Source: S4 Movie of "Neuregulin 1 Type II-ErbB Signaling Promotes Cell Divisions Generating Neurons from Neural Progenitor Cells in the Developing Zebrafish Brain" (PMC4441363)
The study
The authors ask whether Neuregulin 1-ErbB signalling has a role in how neurons are made from neural progenitor cells in the optic tectum (midbrain) of living zebrafish embryos, using the ErbB kinase inhibitor AG1478 and morpholino knockdowns.

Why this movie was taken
To follow individual cells after AG1478 is washed out. Embryos are Tg(pou4f1-hsp70l:GFP; SAGFF(LF)81C), injected with UAS:membGFP and UAS:mCherry so that scattered cells of the neural stem/radial glial lineage are labelled. Red is mCherry; green is membrane GFP in labelled cells and also pou4f1-hsp70l:GFP, a reporter of post-mitotic neurons. Single confocal view; the ventricle (V) and apical side are at the bottom, the basal side at the top. VZ, ventricular zone; SVZ, sub-ventricular zone; NL, neuronal layer. Numbered arrowheads mark followed cells. The caption gives 50 hpf (hours post fertilization) with the inhibitor removal; whether this is washout or imaging start is unclear. The printed clock runs from 0 to about 14 h 24 min over 36 frames. No scale bar is visible in the first or last frame.

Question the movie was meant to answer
After the inhibitor is removed, what do individual labelled progenitors do, and where in the tissue do they do it?

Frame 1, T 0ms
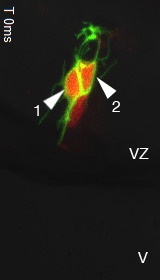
The optic tectum builds its neurons from progenitors of the neural stem/radial glial lineage. In vertebrate neuroepithelia, these cells typically span the wall from ventricle to basal surface, move their nuclei with the cell cycle and round up at the apical surface to divide; some progenitors divide further basally, and post-mitotic daughters detach and settle in the neuronal layer. Neuregulin 1 activates ErbB receptor kinases, which AG1478 blocks. Following single cells after the inhibitor is removed asks whether the progenitors then divide, migrate or differentiate, and at what depth.

At the start, cells 1 and 2 are interphase-like: mCherry fills two elongated somata pressed together along a shared membrane, neither rounded for mitosis. They could be sisters, but no division has been seen. Both somata sit well away from the ventricle. Membrane GFP traces a process toward the apical side, fading before the ventricular surface, and thin basal processes ending in a branched tuft, a radial morphology. Whether the apical process truly ends there or leaves the optical plane is unclear. A third, dimmer mCherry-positive cell lies just apical to the pair. Because membrane GFP and the pou4f1 reporter share a channel, this frame cannot establish whether either cell is already post-mitotic.

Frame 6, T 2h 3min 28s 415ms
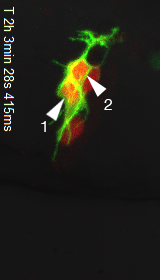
Cells 1 and 2 remain in interphase but rearrange along the radial axis, from side by side to stacked, with cell 2 basal and cell 1 apical. The ventricular edge also shifts, so part of the displacement is drift, but cell 2 shortens and closes on the basal tuft, consistent with real basal movement of its soma. Interkinetic nuclear movement or early neuronal migration could explain this, as could crowding by neighbours.

Their membranes remodel faster than their somata. Side and apical protrusions come and go within about 25 minutes, while the basal tuft spreads sideways and several thin basal processes give way to a thicker stalk. Such turnover probably reflects actin-driven exploration and does not by itself show differentiation.

By about 49 minutes another mCherry-positive cell appears apical to cell 2, then lies beside it. It lacks a clear membrane GFP outline and no mitotic rounding preceded it, so it probably entered the optical plane.

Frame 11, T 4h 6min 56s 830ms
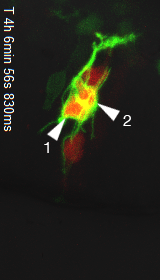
Cells 1 and 2 are still undivided, and cell 2 now reverses its earlier basal shift. Its soma retreats from the tuft by more than the ventricular edge drifts, while the tuft stays put, so the basal stalk lengthens and thins. Cell 1 moves little beyond the drift. This weakens my suggestion of early neuronal migration and fits a soma sliding back and forth within an anchored process. The unmarked mCherry-positive neighbour passes to the basal side, so crowding could contribute.

From about 3h 40min the pair packs into a broader mass, and its thick apical taper gives way to several thin protrusions. Cell 2's mCherry is split by bright membrane signal at the end, which could be a membrane fold or overlap; nothing shows cytokinesis. Rounding before division is possible but unproven.

Dim GFP-positive, mCherry-negative somata become visible around the pair. Those basal to it could be pou4f1-reporter neurons. The one beside it could be a neuron or a cell that carries membrane GFP without mCherry. A third, apical to the pair, is distinct from the pair's brighter process and lies in line with a faint spot at the ventricular surface, probably an endfoot. A focus shift could also have revealed them.

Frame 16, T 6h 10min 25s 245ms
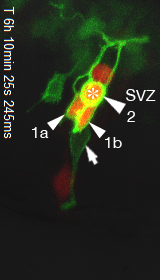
Cell 1 divides away from the ventricle, in the sub-ventricular zone, so it was a cycling progenitor rather than a post-mitotic neuron. It withdraws its long apical protrusions and rounds up by 4h 56min; by 5h 21min it is two cells, 1a and 1b, which lengthen beside each other. Cell 2 then rounds at a similar depth by 6h 10min, probably entering mitosis, but has not split. The unmarked mCherry-positive cell basal to it becomes spherical in the same frame, so it may be entering mitosis too. Non-apical progenitors filmed elsewhere in the zebrafish nervous system usually produced two neurons (PMC5356445); without an untreated comparison, ErbB release cannot be credited.

The dimmer membrane GFP-positive cell (arrow) has its own thin process ending in a ventricular endfoot. It stays in place when the pair's brighter apical process is withdrawn, so the two processes were separate and the pair has no visible ventricular contact as it divides. Nearer the ventricle, an mCherry-positive soma moves apically beyond the drift, consistent with interkinetic movement.

The mCherry-negative cell beside the group brightens and extends a thin process. Its outline is becoming brighter than its interior, so membrane GFP contributes and a neuronal identity is not shown.

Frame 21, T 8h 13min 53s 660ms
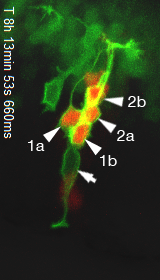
Cell 2 completes its division in the sub-ventricular zone, so both followed cells have now divided away from the ventricle. By 6h 35min it has become 2a and 2b, stacked apical to basal, whereas 1a and 1b separated side by side. The thick basal stalk continues from 2b to the still active tuft, suggesting that 2b keeps cell 2's process, though overlap with its neighbours leaves this open. Cell 1a spreads sideways but remains tethered by a thin, arched basal process. Short protrusions from 1a and 1b come and go; none of the four daughters migrates away or shows a clear neuronal fate. The rounded mCherry-positive neighbour basal to 2b becomes wedge-shaped by 6h 35min, and separate mCherry masses appear there by 8h 14min; it may have divided, but overlap hides the event.

The mCherry-positive soma near the ventricle probably divides there. It rounds up beside the arrow cell's endfoot by 7h and is two-lobed by 7h 24min, and the two masses then move basally. Their combined mCherry stays close to that of the single rounded cell, as expected from division, although cytokinesis was not seen and a second cell entering focus is not excluded. The arrow cell keeps its endfoot without dividing.

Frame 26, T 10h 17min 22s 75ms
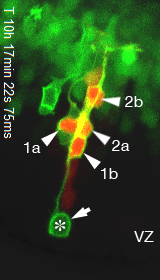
The arrow cell, a ventricle-attached progenitor, now carries its soma to the apical surface and rounds up there, almost certainly for mitosis. Its soma closes on the endfoot gradually until about 9h 28min, then covers the remaining distance within roughly 50 minutes, shortening the apical process until the cell is a sphere in the ventricular zone. A thin process still trails basally. This is interkinetic movement; in zebrafish retina such directed apical runs occur in G2, last 5 to 30 minutes and require actomyosin (PMC2791877). Cytokinesis has not begun, but the site contrasts with the sub-ventricular divisions of cells 1 and 2.

The mCherry-positive neighbour stretches into a long radial column beside it and stays basal to the rounded cell, so it is separate. By 10h 17min the column is a dumbbell, one lobe against 1b and the other above the rounded cell, which supports two daughters of the probable apical division moving apart.

The four sub-ventricular daughters remain undivided near their birthplaces. 2b keeps its depth while 2a, 1a and 1b shift apically, roughly with tissue drift, thinning the 2a–2b connection. The basal stalk also looks thinner, possibly from refocusing.

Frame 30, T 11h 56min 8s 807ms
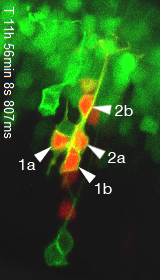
The ventricle-attached progenitor completes its division at the apical surface, within 25 minutes of rounding up. By 10h 42min a bright membrane separates two equal-sized daughters side by side, the plane running roughly perpendicular to the ventricle. Such planar divisions can give both daughters apical membrane, but that does not reveal their fates. By 11h 31min they lengthen, and one soma sits more basally than its sister, probably beginning its interkinetic return. Two thin processes appear basal to the pair from 11h 6min, so each daughter may have one, regrown or inherited.

Just basal to them, the mCherry-positive column has resolved by 11h 56min into two separate bodies of similar size, one against 1b and one above the ventricular sisters. They are probably the daughters of the cell that rounded at the ventricle near 7h.

The four sub-ventricular daughters do not divide again. 2b bulges to one side of the basal stalk, which runs past it toward 2a and 1b; this weakens my assignment of the stalk to 2b. 1a grows an apical protrusion. A GFP-only soma now shows against 1a's basal side, but the arched process alongside it carries mCherry, so it more likely belongs to 1a. More GFP-positive somata appear in the neuronal layer, through reporter accumulation or refocusing.

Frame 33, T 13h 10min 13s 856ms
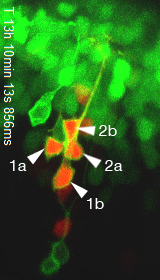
Two sub-ventricular daughters reposition along the radial axis, with no new division. 2b slides apically more than twice as far as 2a or 1a, mostly before 12h 45min, until it meets its sister 2a. The basal tuft barely moves, so the stalk lengthens. The stalk now joins 2b's basal corner, reviving the assignment I had weakened: 2b probably slides on cell 2's inherited process, though overlap remains possible. Then, in the last 25 minutes, 1b pulls apically from 2a, leaving a thin membrane bridge or contact. Neither movement resembles a newborn neuron leaving for the neuronal layer; both could be pulling on processes or crowding.

1a withdraws its apical protrusion to a stub, so that was exploratory. The GFP-only cell beside it narrows toward the arched basal process, but the process still carries mCherry, so it belongs to 1a or another double-labelled daughter rather than to that cell.

The ventricular sisters keep their offset, so interkinetic return has not progressed. The two mCherry-positive bodies basal to them stay separate and shift apically with the tissue. More bright GFP somata show basally, by reporter accumulation or refocusing.

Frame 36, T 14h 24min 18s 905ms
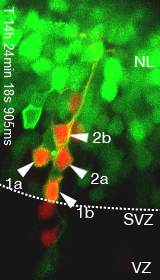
The four sub-ventricular daughters end the movie undivided, about 9 h after cell 1 split and nearly 8 h after cell 2. The tuft hardly moves while all four shift apically, 1b most and 2b least, so the group stretches radially, probably through tissue growth or drift. Cell 1b narrows and touches the dotted line, which has the SVZ label on its apical side and so marks the border between neuronal layer and SVZ. The other three lie on the neuronal-layer side. 1b's gap from 2a widens only slightly, giving little evidence of active migration. 2b stays against 2a with the stalk at its basal corner, supporting inheritance of cell 2's process. 1a rounds slightly, too little to call mitosis.

GFP-positive somata now surround the group, but the daughters' interiors do not gain GFP, so none has visibly switched on the pou4f1 reporter. The two mCherry-positive bodies that probably arose at the ventricle lie apical to the border. The ventricular sisters blur, probably leaving focus, so their return cannot be followed.

After inhibitor removal, progenitors thus divided both at the ventricle and in the SVZ, but daughter fates and any dependence on ErbB recovery remain unresolved without controls.

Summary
Tectal progenitors divide either at the ventricle or deeper in the wall, and post-mitotic daughters build the neuronal layer. Cells 1 and 2 began as adjoining interphase cells away from the ventricle, linked to a basal tuft. For about 4.5 h their somata shifted radially and their protrusions turned over. They withdrew their long apical process, and without first reaching the ventricle cell 1 rounded by 4h 56min and split by 5h 21min; cell 2 rounded by 6h 10min and split by 6h 35min. A third cell, with a ventricular endfoot, brought its soma apically, rounded up around 10h 17min and split side by side by 10h 42min. An unnumbered mCherry-positive cell rounded at the ventricle near 7h and probably divided there: it became two-lobed, then a dumbbell, and by 11h 56min two separate bodies.

Daughters 1a, 1b, 2a and 2b did not divide again. As the wall lengthened between tuft and ventricle, their somata shifted apically; 2b also slid toward 2a. GFP-positive, mCherry-negative somata, mostly probable pou4f1-reporter neurons, became visible basally, then progressively closer to the ventricle. The cell beside the group with a bright outline is less certain, because it carries membrane GFP.

The final dotted line marks the border between neuronal layer and SVZ. The four daughters end at the neuronal layer's apical edge, with 1b touching the line.

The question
The movie answers this partly. Where and when cells divide is clear: after inhibitor removal, two followed progenitors divided in the sub-ventricular region (4h 56min–6h 35min), with no ventricular division of their own during the movie. The endfoot-bearing cell divided at the ventricle later (10h 17min–10h 42min). The companion S1 and S2 movies, whose captions mention no inhibitor, show the same two sites, with neurons produced from the sub-ventricular divisions, so the sites need not be an effect of release.

The daughters remained near their birthplaces (8h 14min–14h 24min) and ended within the neuronal layer's apical margin. That position and their lack of further division fit neuronal differentiation but do not prove it: the GFP inside their somata did not rise, so reporter expression was not seen within 8–9 h of birth. Some deeper mCherry-positive cells in the companion post-inhibitor movie (S5) do gain GFP. Dependence on ErbB recovery cannot be judged without continuously inhibited and matched untreated embryos.

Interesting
1. The neuronal layer may grow from basal to apical, incorporating daughters where they are born. The GFP front moves apically about twice as far as the tissue drifts, and surrounds the daughters by 14h 24min without their moving basally. The companion S3 movie, also after AG1478 removal, shows the same basal-to-apical spread. Confidence is moderate to high for the spread and moderate for incorporation, since reporter delay and refocusing contribute. Birth-dating plus a separately coloured neuronal reporter in volumetric movies would test it.

2. Cells 1 and 2 divided about 75 min apart while touching. They could be sisters sharing cell-cycle timing, or cells released together from an inhibitor-induced arrest. An mCherry-positive neighbour basal to cell 2 also became spherical at 6h 10min and the near-ventricle cell rounded at about 7h, so up to four cells may have entered mitosis within about 2 h. Confidence in the timing of cells 1 and 2 is high, in the unmarked cells moderate to low, and in either cause low. FUCCI imaging of clones before, during and after AG1478, with vehicle washout, would separate these.

3. Daughter 2b probably inherits cell 2's basal process and slides along it while the tuft stays nearly fixed. The process might anchor its soma or retain basal signals. Confidence is moderate for inheritance, given overlap, and low for function. Single-cell photoconversion, three-dimensional imaging and laser cutting of the process would test this.

